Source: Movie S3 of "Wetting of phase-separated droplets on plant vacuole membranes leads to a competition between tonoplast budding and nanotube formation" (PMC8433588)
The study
The authors image vacuoles in living embryos of the plant Arabidopsis thaliana during seed development, when vacuoles are remodelled into protein storage vacuoles. They ask what physical mechanism underlies this change, combining live imaging with theory and artificial vesicles.

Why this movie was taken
It is part of the basic description of the vacuole interior (lumen) and its enclosing membrane, the tonoplast, over time. Confocal live-cell imaging, single panel. Green marks the tonoplast, most likely through the tonoplast protein GFP-TPK1. Magenta marks the vacuolar lumen, most likely stained with 20 µM neutral red; the paper does not state the exact labels for this movie separately. No drug treatment is mentioned for it. Field of view is 21 µm wide by 12.6 µm high (about 0.17 µm per pixel). One second of playback corresponds to 1 min of real time; the interval between frames is not stated and no clock is printed.

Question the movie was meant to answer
How is the magenta-labelled content distributed inside the vacuole, and do its distribution and the outline of the membrane change over time?

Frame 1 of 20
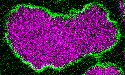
An embryonic vacuole is caught here before its contents show any clear partitioning: one large, irregular compartment, about 19 µm long, is filled throughout with lumenal signal. Its boundary is the tonoplast, marked probably by the potassium channel fusion GFP-TPK1. The lumen label is probably neutral red, a weak base that becomes protonated and trapped in compartments acidified by tonoplast proton pumps, so its retention suggests an intact, acidic vacuole. In maturing Arabidopsis seeds generally, the secretory pathway delivers globulins and albumins to such vacuoles, which are remodelled into many smaller protein storage vacuoles. The movie asks whether the contents stay mixed or separate into condensed domains, and whether the membrane changes shape with them.

At this moment the lumen looks essentially well mixed. Only fine speckle is resolved, best read as detector noise, with no bounded droplets; small condensates could still be hidden. The right-hand lobe is about a quarter dimmer than the centre, but it has no internal boundary, so it is probably a thinner part of the vacuole in this optical section rather than a depleted phase. The tonoplast is continuous but not rounded: it has broad lobes, shallow inward bays and a sharp notch with a short membrane spur. A taut, inflated vacuole would be smoother, so this one probably has spare membrane or is moulded by cytoplasm and neighbouring organelles. Parts of other labelled vacuoles or lobes lie nearby, and a connection outside this optical plane cannot be excluded.

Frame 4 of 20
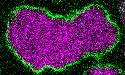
The tonoplast flexes a little while the lumen stays mixed. The floor of the broad bay between the two upper lobes sharpens from flat to a shallow V, its deepest point sinking only 0.15 to 0.2 µm farther below the flanking lobes, about the size of one image pixel. Much of the apparent inward movement is shared by the lobes and the two-lobed lower tip, which shift the same way by up to about 0.2 µm, so the whole vacuole is also drifting. At the opposite upper shoulder, the tonoplast moves inward by about a quarter of a micrometre and looks more diffuse, perhaps because the membrane tilts through the optical section there; a small focus shift could add to both changes. What bending remains fits a membrane under low tension, probably pushed by moving cytoplasm or a neighbouring organelle, neither of which is labelled.

The short spur at the right-hand notch changes in strength from frame to frame, so it is not evidence of a stable tether. No condensed or depleted domain persists in the lumen, so the vacuole shows no resolvable demixing yet.

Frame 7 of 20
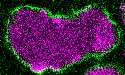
The vacuole contents are now separating into dye-rich and dye-poor regions. Lumenal label first builds up faintly in the right-hand lobe, then grows into a patch about 4 µm across. The lower-left tip brightens next, followed by smaller patches beneath the upper bay and along the lower margin, while the central lumen dims. This redistribution within one continuous tonoplast fits phase separation, probably of storage proteins, with neutral red partitioning into the condensed phase. Bleaching could dim the centre but would not create local enrichment.

The patches mostly border the tonoplast, which suggests that the condensed phase wets the membrane, either nucleating there or settling there after forming out of plane. Their edges are still diffuse, so they may be young or only partly in the optical section.

The V-shaped bay has flattened again and the upper-right indentation is shallower, so that flexing was reversible. No new bud or neck has formed around any patch.

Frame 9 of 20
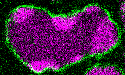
The dye-rich phase appears and grows at several places along the tonoplast at once. The patch beneath the upper bay jumps to a cap about 4.5 µm wide, roughly tripling its area by frame 8, and then hardly enlarges. In the same step new patches appear at the upper-left shoulder, which reaches about 3.5 µm by frame 9, and as a thin layer under the tonoplast of the upper-right lobe. The lower-left patch spreads over the small cusp toward the neighbouring tip, and the right-lobe domain fills more of its lobe. The lumen between them dims a little further, which fits condensates, probably of storage proteins, drawing material from the dilute phase. The sudden, one-step growth of the bay cap, with little matching loss from the lumen, suggests that drops arriving or fusing from outside the plane also contribute.

The bay cap now bulges into the lumen with a clearer rounded inner edge, as expected for a liquid-like drop that partially wets the membrane. Caps occupy both outward pockets and this inward-bent bay, so membrane curvature alone does not set their position. The tonoplast outline barely changes, which argues against a large focus shift and shows that condensate growth is, so far, outpacing any membrane remodelling.

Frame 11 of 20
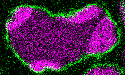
The dye-rich condensates now behave as mobile, liquid-like bodies on the tonoplast. The cap under the upper bay first flattens and stretches along the membrane until it joins the thin dye-rich layer in the upper-right lobe, then vacates most of the bay and lines that lobe's slope, its centre having moved about 3.5 µm. It passes through this stretched intermediate with its area staying near 10 µm², so sliding along the membrane and merging is likelier than independent dissolution and regrowth, though movement of a three-dimensional drop through the optical plane could look similar. The bay itself hardly moves, so the condensate is not anchored to that curvature.

The upper-left cap also spreads down its shoulder. The small lower-margin patch fades as a dye-rich strip briefly links its site along the tonoplast to the foot of the right-lobe domain, so it has probably flowed into that domain, although dissolving or leaving the plane remains possible. The right-lobe domain stays separated from the relocated cap by a narrow strip of dim lumen. The lower-left condensate still straddles its cusp, and no tonoplast bud or neck forms.

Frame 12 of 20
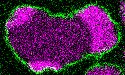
The two condensates on the right have coalesced. The dim lumen that separated the relocated cap from the right-lobe domain is now filled, leaving one continuous dye-rich body about 8 µm long. Its area, about 28 µm², nearly equals the sum of the two before contact, so the merger needs little new material. The cap's trailing edge has withdrawn another 2.7 µm or so from the bay, so its drift toward the lobe led into the merger. Fusion without a lasting waist supports a liquid-like protein phase, in which interfacial tension favours less surface against the dilute lumen. A connection first made outside this plane is also possible.

The merged condensate lies against the tonoplast along the lobe's upper flank and underside, but a dim pocket about a micrometre deep separates it from the membrane at the lobe's outer tip. Its inner face spans the lobe's mouth from the bay's shoulder to the lower indentation. Both indentations predate the merger, so they cannot be credited to capillary pull. The upper-left cap retracts slightly from its lower shoulder, while the lower-left condensate still covers its cusp. The tonoplast outline changes little, so droplet coarsening is still running ahead of membrane remodelling.

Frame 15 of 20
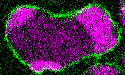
The merged right-hand condensate is relaxing after coalescence. Its inner face first looks stepped, then straightens within one frame into a clear, nearly flat boundary running obliquely from the bay's shoulder to the lower indentation, and shifts little afterwards. The upper part fills about 0.8 µm into the lumen while the lower contact recedes about 0.7 µm along the tonoplast, with the area nearly unchanged, as expected if interfacial tension redistributes a liquid-like protein phase at roughly constant volume. Rotation of a three-dimensional drop through the optical plane could contribute.

The upper-left cap also gains a straighter inner edge across its lobe, and the lower-left condensate forms a more even band over its cusp. Nearly flat faces on membrane-bound bodies suggest partial wetting and little pressure difference between the phases. The three condensates persist without further fusion, so coarsening has slowed, perhaps because dilute lumen still separates them. The dilute lumen dims slightly more, so material probably continues to partition into them.

The cusp under the lower-left condensate keeps its shape. The upper bay becomes about 0.15 µm shallower, close to the limit of what can be resolved, and no neck forms at any contact line, so capillary remodelling is not evident.

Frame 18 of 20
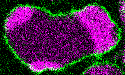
The vacuole has settled into a slowly changing two-phase state: three membrane-bound condensates, probably storage protein, persist beside a dilute lumen. None fuses or detaches, and no new droplet forms in the central lumen. Pinned contact lines or separation by lumen could slow further coarsening, but two condensed bodies on one side remaining apart is not proof of equilibrium.

The right-hand condensate keeps a clear, oblique inner face, with only small shifts. The dim pocket between it and the tonoplast at the lobe's outer tip persists, so that patch of membrane is either poorly wetted or lies over a tilted drop or membrane.

The tonoplast still shifts slightly. The upper bay becomes shallower as its right flank, next to the right-hand condensate, moves outward by about a quarter of a micrometre, and the small cusp beneath the lower-left condensate flattens by about 0.1 µm in one step and stays flatter. Both changes are near the resolution limit. Tension at the contact lines, slight swelling of the vacuole or pushing from outside could produce them, and the bay also flexed before condensation. No deepening neck appears at any contact line, leaving capillary remodelling undemonstrated here.

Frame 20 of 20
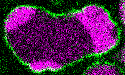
The vacuole ends the movie as one compartment holding two coexisting phases, with little change over this last interval. The three dye-rich condensates keep their places and nearly their sizes, and the central lumen shows only noise-scale speckle, so no new droplets are resolved there. Growth and coarsening have therefore become slow compared with the earlier sliding and fusion. The right-hand body keeps its oblique face, and the dim pocket at its lobe's tip persists, which makes noise an unlikely explanation for it.

The tonoplast holds its shape over this interval. Compared with the start, the upper bay is shallower, about 1.4 µm instead of 1.8 to 2.0 µm, and the vacuole's section is about 4% larger with almost the same perimeter. That would fit slight rounding by swelling of a vacuole with spare membrane, although a small change in focal plane could give the same difference.

Across the movie, the contents reorganise far more than the membrane does. Wetting probably holds the condensates at the tonoplast, but no bud or neck encloses one. Remodelling of Arabidopsis protein storage vacuoles is reported to take several days (PMC10203268), so any division into smaller protein storage vacuoles would have to come later, or outside this plane.

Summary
An embryonic vacuole concentrates storage proteins inside an acidic lumen bounded by the tonoplast. In this movie, a single vacuole separates into dye-rich and dye-poor regions, probably protein condensates in a dilute phase. No clock or frame interval is given, so times are frame numbers. Through frame 4 the lumen looks mixed while the tonoplast flexes slightly. Dye builds up in the right-hand lobe from frame 5, and by frame 7 patches lie at several places, mostly at the membrane, while the central lumen dims. The patches grow through frame 9, partly perhaps by drops entering the plane. By frame 11 one has slid from the upper bay into the upper-right lobe, and by frame 12 it has fused with the right-lobe domain, with total area conserved. By frame 13 the merged body has relaxed to a nearly flat inner face, and three condensates persist to frame 20. Growth, movement and fusion suggest a liquid-like phase that partially wets the tonoplast. No bud or neck encloses a condensate.

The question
The labelled content starts nearly uniform (frame 1), becomes patchy (frames 5 to 7), and ends in three condensates touching the tonoplast beside a central lumen about half as bright as at the start. Its distribution therefore changes clearly, including movement and fusion between frames 9 and 12. The tonoplast outline changes only modestly: the upper bay deepens by up to about 0.2 µm at first, then becomes gradually shallower, ending near 1.4 µm instead of 1.8 µm, the right-hand notch softens, and the lobes persist. The movie answers the descriptive question clearly for this plane of one vacuole. It answers the mechanism only partly, because no membrane deformation can be attributed to the condensates, and material arriving from other planes cannot be excluded. In a companion movie of this study, 1,6-hexanediol dissolves similar dye-rich bodies and their budded membranes smooth out, which supports condensates that can deform the tonoplast. Storage proteins are reported to form such droplets in plant vacuoles (PMC10203268), but the identity of the condensed material here remains inferred.

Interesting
First, demixing becomes visible during imaging, from frame 5. The vacuole may have crossed a concentration or pH threshold, but light exposure, neutral red or entry of existing drops into the plane could explain it. Confidence in the trigger is low. Test with a tagged storage protein, a lumenal pH sensor, varied light dose and volume imaging.

Second, the compartment beneath the right lobe dims only by about 13%, without visible condensates, while the central lumen loses about half its signal. Bleaching alone is therefore unlikely to explain the central loss. The compartment could be a separate vacuole or a dilute-phase lobe of the same one. The small dimming is moderately certain, its cause uncertain. Test continuity by three-dimensional imaging and by photobleaching a lumenal protein.

Third, a dim pocket about a micrometre deep remains between the right-hand condensate and the lobe's tip (clear from frame 12 to 20, probably present earlier). That tonoplast patch may be poorly wetted, or the drop may be tilted. Confidence is high for the pocket, low for altered wetting. Test with contact angles measured in three dimensions and tonoplast lipid or protein markers.

